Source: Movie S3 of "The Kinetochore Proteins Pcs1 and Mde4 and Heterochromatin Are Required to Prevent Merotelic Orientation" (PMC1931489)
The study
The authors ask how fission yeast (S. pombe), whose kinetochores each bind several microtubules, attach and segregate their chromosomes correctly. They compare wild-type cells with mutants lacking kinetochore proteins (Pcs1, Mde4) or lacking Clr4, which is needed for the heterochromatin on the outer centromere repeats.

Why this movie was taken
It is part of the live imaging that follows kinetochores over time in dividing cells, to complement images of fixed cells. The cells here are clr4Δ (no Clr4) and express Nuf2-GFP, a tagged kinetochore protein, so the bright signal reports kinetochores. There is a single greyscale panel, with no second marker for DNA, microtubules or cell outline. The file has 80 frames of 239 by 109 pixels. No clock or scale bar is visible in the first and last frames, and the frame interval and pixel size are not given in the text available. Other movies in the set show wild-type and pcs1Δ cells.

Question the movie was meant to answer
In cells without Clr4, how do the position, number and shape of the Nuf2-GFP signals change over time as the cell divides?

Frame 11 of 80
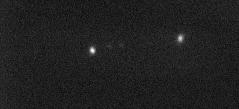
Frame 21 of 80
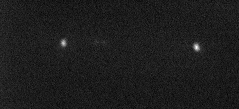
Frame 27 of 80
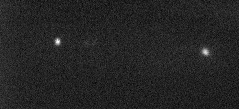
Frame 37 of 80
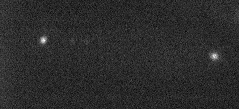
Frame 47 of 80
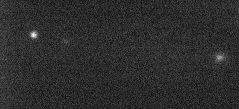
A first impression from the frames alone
Laggard-to-near-pole distance switches from scaling with the spindle to a nearly fixed length. Seen: until about frame 21 the inner laggard's gap to the near cluster grows with the spindle, at roughly a fifth to a quarter of its length. From then to about frame 57 the gap stays within a narrow band, while the spindle lengthens by about another 40% and then recoils. The far side takes up almost all later elongation. The notes describe pieces of this but not one long plateau. A plain tug-of-war has no obvious reason to hold one distance through slowing, merger and recoil. Inference: the laggard may sit at a structural limit, such as the rim or bridge neck of the near daughter nucleus once the nucleus becomes dumbbell-shaped. The plateau is about a sixth of the full spindle length, plausible for a daughter nucleus in a spindle of usual final length, though the pixel size is unknown. A near-pole microtubule bundle that stopped growing is the alternative.

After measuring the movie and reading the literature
Lagging chromosome stops drifting from its nearer pole
In 2 of the 5 lagging kinetochores that could be followed long enough in fission yeast mutants (both in cells without Clr4), the laggard first fell behind the nearer pole and then stayed at a nearly constant distance while the spindle kept lengthening.

What cannot be settled comes first. No movie in this set marks tubulin, spindle poles or the nuclear envelope, and wild type (S7) was not opened. The cause of the behaviour below is therefore inference, and so is any link to loss of Clr4.

The cell in Movie S3 carries one lagging kinetochore, seen as two faint Nuf2 foci between two bright clusters. Fitting the foci in every frame confirms the reader's main observation. To about frame 21 the inner focus falls behind the near cluster, taking a third of spindle growth. It then steps back about 5 px and stays at 28-35 px to frame 57, while the spindle lengthens 37% more and recoils. Two corrections apply: the early phase is steeper than proportional, and the plateau drifts slowly upward, with the gap still correlated with spindle length (r = 0.59). The outer focus keeps moving away until the pair merges, so the plateau belongs mainly to the inner half.

The change falls close to a halving of spindle speed at frame 22.5. Slowing alone is not enough, since the near side's share of growth drops from 34% to 6-10%. Near cluster and laggard travel together outward and through the short recoil; only then does the laggard run to the near cluster. With the figure's scale bar and 30 s interval, the plateau is about 1.9 um.

Across movies, 2 of 5 laggards that could be followed long enough show a clear plateau: S3 and S4, both clr4-delta, at 1.9 and 2.5-3.1 um. One in S6 is weak and noisy near 1 um. Two do not plateau, including S5, which separates to about 5 um. One automatic S5 fit did flatten, but that tracker fell behind the visible track.

I favour unequal merotelic attachment, in which the near bundle stops net lengthening, at about even odds. The step back, the drift and the three laggards without a clear plateau count against a simple version. A nuclear rim or bridge neck is less likely as a shared limit, yet not excluded for this cell: fission yeast microtubules slow inside the nuclear bridge.

The paper shows this cell as stills in Figure S8C and reads splitting and recoil as merotely; I found no distance plot there. Unequal attachment resolving a laggard is known in worm meiosis. Courtheoux 2009, Cimini 2004 and Pidoux 2000 could not be read and may hold similar traces. This is a real, modest finding resting on two cells.

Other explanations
1. Structural limit at the daughter-nucleus rim or bridge neck (about 20%). For: about 2 um is plausible for a daughter nucleus; switches fall at mid-anaphase lengths in S3 (137 px, 8.4 um) and S4 (113 px, 7 um). Against: the S5 laggard passes 1.9 and 3 um and reaches about 5 um; plateau lengths differ. No envelope marker, so not excluded for S3.
2. Partial loss of far-pole connections near frames 22-24 (about 15%). For: the step back, and the simultaneous fall in spindle speed. Against: the foci stay split and the outer one moves away until frame 43.
3. Slower spindle with unchanged partition (under 10%). For: spindle speed halves at about the same frame (22.5; gap breaks fitted at 19-24). Against: share falls from 34% to 6-10%, and S4 flattens without prior slowing.
4. Tracking or projection artefact (under 10%). The track shows in the kymograph and scatter is 1 px; the same fits catch the early growth and late poleward run. Tilt cannot be measured in a single panel, and the far cluster is out of focus in frames 44-51.

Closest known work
Nearest paper opened: PMC9018073. In S. pombe, microtubule growth speed falls about 60% once plus ends enter the nuclear bridge after the dumbbell transition, a cue tied to distance from the closest pole. Same: a position-linked switch in mid-anaphase. Differs: no laggards in the passages read, and spindle speed stays constant. Left as new: a two-phase gap between a lagging kinetochore and its nearer pole.
PMC7101234 (opened): lagging X in C. elegans; microtubules to both poles lengthen and asymmetry in their number resolves it. No plateau in the passages read.
PMC2869355 (opened): fission yeast laggards kymographed; merotely said to slow elongation, citing Courtheoux 2009. Its own laggards are not merotelic.
PMC8629432 and PMC5966435, opened: human lazy or merotelic kinetochores; no fixed near-pole distance in the passages read.
PMC1931489: source, opened.
Not read: Courtheoux 2009 (id tried in a check is not in the open collection), Cimini 2004, Pidoux 2000. These are leads from memory and may already contain such traces.

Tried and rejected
Strictly proportional early phase: rejected, the ratio rises from 0.15 to 0.25. Exactly fixed plateau: rejected by the drift. By-product of spindle slowing: rejected, the partition falls and S4 does not slow first. One universal 2 um limit: not supported, S5 and S4 disagree. An automatic S5 fit did give a flattening (1.91 to 0.73 px/frame); I set it aside because that tracker ends at 62 px whereas the kymograph and the seeded track reach about 80 px, but this choice was not checked by a third method. Cell haze in median images gave no usable nuclear outline.

